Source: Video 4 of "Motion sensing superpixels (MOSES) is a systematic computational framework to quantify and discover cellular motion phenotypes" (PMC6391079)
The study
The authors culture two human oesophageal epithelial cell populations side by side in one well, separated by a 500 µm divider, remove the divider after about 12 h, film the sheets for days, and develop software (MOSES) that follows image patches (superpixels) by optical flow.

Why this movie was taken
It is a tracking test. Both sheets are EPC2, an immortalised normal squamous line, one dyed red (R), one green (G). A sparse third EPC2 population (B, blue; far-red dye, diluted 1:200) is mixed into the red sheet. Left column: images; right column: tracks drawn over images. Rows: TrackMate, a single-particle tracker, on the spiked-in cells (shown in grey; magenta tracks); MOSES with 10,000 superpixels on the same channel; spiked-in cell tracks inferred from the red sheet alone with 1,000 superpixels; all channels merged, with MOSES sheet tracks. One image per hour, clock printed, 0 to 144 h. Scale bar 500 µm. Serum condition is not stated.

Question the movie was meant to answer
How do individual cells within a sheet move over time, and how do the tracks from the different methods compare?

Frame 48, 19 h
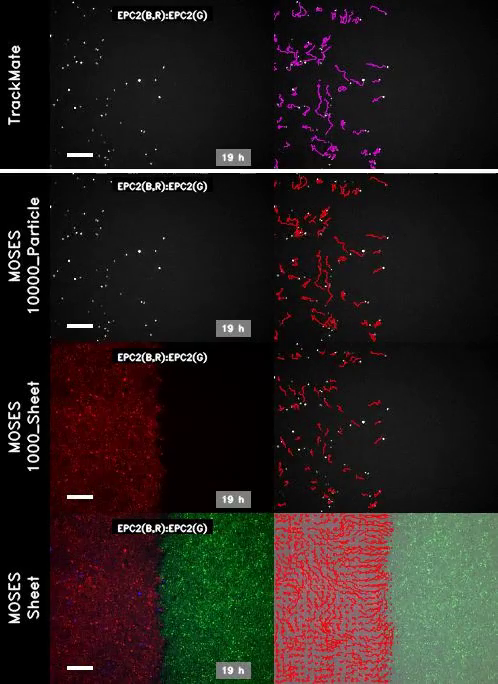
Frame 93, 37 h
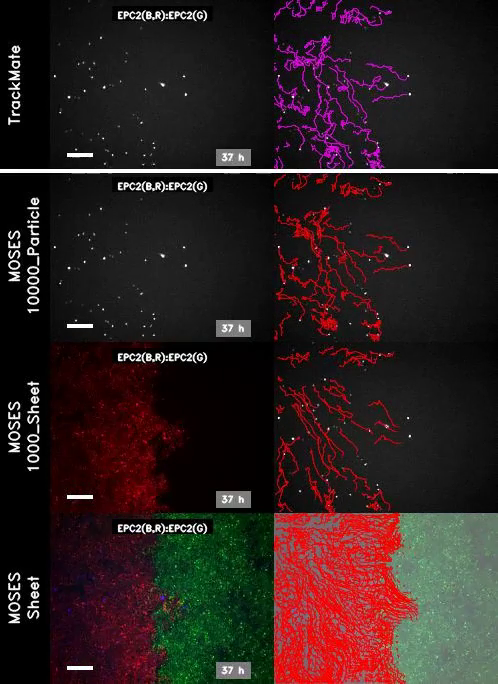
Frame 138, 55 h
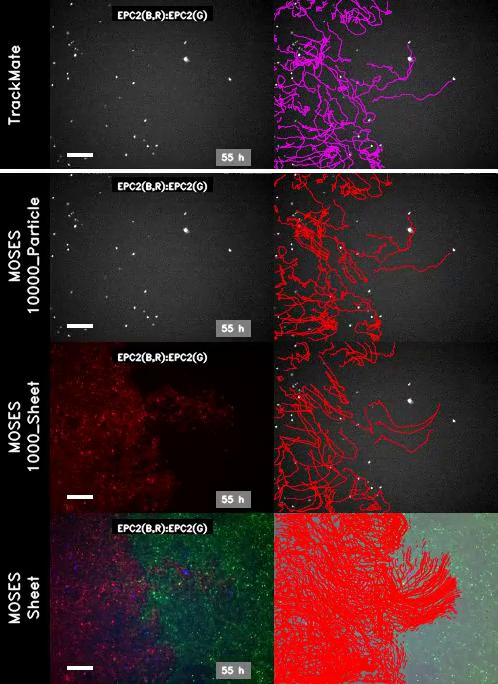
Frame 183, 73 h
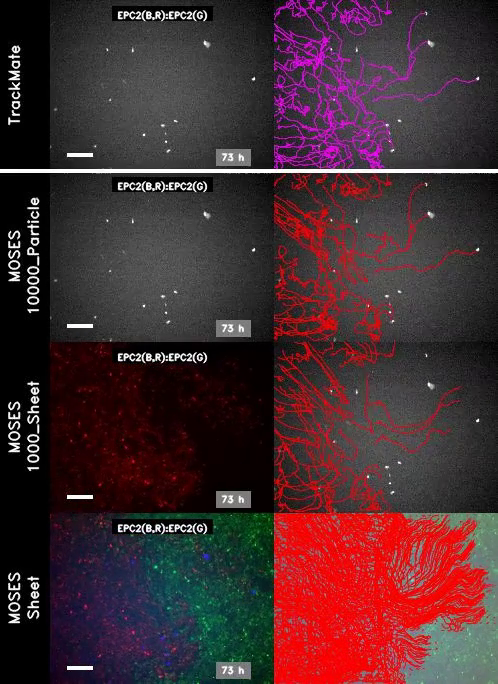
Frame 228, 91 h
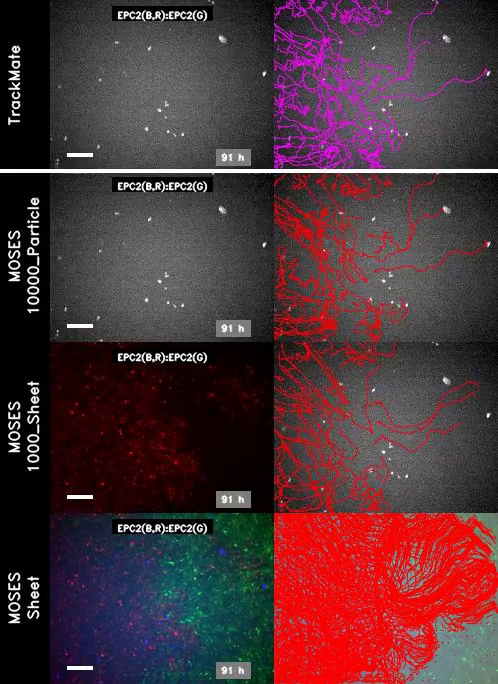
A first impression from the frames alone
Fastest motion comes a day or more after gap closure, as R and G flow in opposite directions. Frames: the sheets meet at about 16-19 h, yet B cells move fastest at about 42-54 h (near 47 µm/h by the notes, against 10-20 µm/h during closure). Most R streams away from G while G flows outward. Established: free edges drive closure and contact usually slows sheets; confluent keratinocytes can still flow collectively. Inference: a delayed trigger, such as released tension, growth-factor or medium effects, or pull from space outside the field, sets off a flow unrelated to the original wound. The background does not explain its timing or direction.

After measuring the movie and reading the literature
Joined cell sheets later flow apart, at speed
In this well two identical oesophageal cell sheets, having met at 16-20 h, sped up to about 50 µm per hour at 42-54 h while flowing away from the line where they met; across the paper's three independent serum wells of this kind the outward turn was seen in five of six sheets, and a similar reversal is already published for other colliding sheets.

What cannot be tested comes first: this movie's serum condition is not stated, the sheets' outer edges lie outside the image, and there are no force, density or signalling data. The motion is measured; its cause is inferred.

Two sheets of one normal oesophageal line close their gap at 16-20 h. They then keep accelerating. Re-tracked far-red cells rise from a median of 22-27 µm/h around closure to 51 at 48-54 h and nearly stop after 100 h. On one-hour steps the rise is only from about 30 to 50, so part is straighter paths. Red and green, measured separately, both peak near 50 (2 of 2 sheets). At 44 h red moves left at 35 and green right at 36 µm/h, which drift cannot do. Later both also turn upward, and red's leftward motion fades by 56 h, so the picture is not purely opposite.

In the two other independent EPC2:EPC2 serum wells, 3 of 4 sheets flow outward after closure. Only 1 of 4 peaks a day or more later; in video 6 speed is already about 50 by 12-24 h, and one video 2 sheet hardly moves. Facing other lines, 9 of 10 EPC2 sheets move outward, but the five in video 7 are first pushed by CP-A, and four have EGF. None of three 0% serum wells shows it. CP-A:CP-A also reverses, so the turn is not peculiar to EPC2.

The account I favour, at about even odds, is slow serum-linked mobilisation: sheets move in while the gap is open and out once free space remains only outside. Outer tears that open and refill in two video 6 wells fit. Against it, in video 4 and video 6 EPC2:EPC2 the outward flow begins near the interface and spreads outward; only facing AGS does it begin outside. Release of compression after collision is therefore a strong rival.

The paper plots a one-sided late burst in Fig 3A and outward EPC2 streaks in Fig 4B, but in the passages read describes speed only as averages. Heinrich et al. already report convergent flow becoming divergent when identical MDCK sheets collide, and Lång et al. serum-triggered bursts in unwounded keratinocytes. What is left as new is the long delay in some wells, and the cell type. The reader's observation holds for this well; 'unrelated to the original wound' does not, because the flow is arranged about the old gap.

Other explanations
1. Collision launches a repulsion or release of compression from the interface (about 35%, may act with the best account). For: outward spread from near the interface in 2 of 4 wells mapped; published reversal on collision in MDCK. Against: AGS begins outside; no recoil for 15-20 h in video 4; none in 0% serum.
2. Collective flow whose direction is chance or large vortices (about 10%). For: shared upward motion at 48-55 h, later sign changes, one silent sheet. Against: outward in 5 of 6 EPC2:EPC2 sheets including video 4.
3. Partner pushes. Excluded for AGS (speed 3-4). Plausible for video 7, where CP-A advances first; yet at 48-60 h EPC2 still moves at -20 to -25 while CP-A is at -3 to +10.
4. Stage or medium drift, tracking error (under 2%). Against: opposite R and G, B agrees, control shift recovered.
5. Medium change or feeding (about 3%): not mentioned in passages read, not testable.

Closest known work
Nearest: PMC9276766 (Heinrich 2022; opened, passages). Identical MDCK sheets with free outer edges: cells near the boundary symmetrically reverse shortly after collision, convergent motion becoming divergent. Same: the reversal. Differs: MDCK, prompt; no late whole-sheet speed peak in the passages read.
PMC6131553 (Lang 2018; opened, passages): serum re-stimulation of starved HaCaT sheets gives a burst of long-range migration without wounds. Same: serum-linked burst in keratinocytes. Differs: prior starvation, onset within hours, no collision.
PMC9371707 (2022; opened, passages): serum-activated confined HaCaT flow from edge to centre 5-8 h after serum. Differs: opposite direction, confined, early.
PMC5990758 (abstract only): backward velocity waves in spreading monolayers. Not opened.
Left as new: only the long delay (peak 25-35 h after closure in both sheets of one EPC2:EPC2 well) and the cell type.

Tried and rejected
Stage drift (opposite R and G). Repeated frames (hourly images extracted). Single-tracker artefact (B, R and G measured separately). Spike-in peculiarity (unspiked wells turn too). Outer-edge pull as sole cause (spread is mixed). 'Late peak in all wells': rejected, video 6/1 peaks soon after closure and one video 2 sheet never does. 'Specific to EPC2': rejected, CP-A:CP-A also turns. Video 7 as five clean reversals: rejected, CP-A pushes first. Videos 1 and 6 as separate replicates: same well. Dark-width closure failed for three video 6 panels because of dim background; closure there read from frames for EPC2 only, not measured for CP-A and OE33.

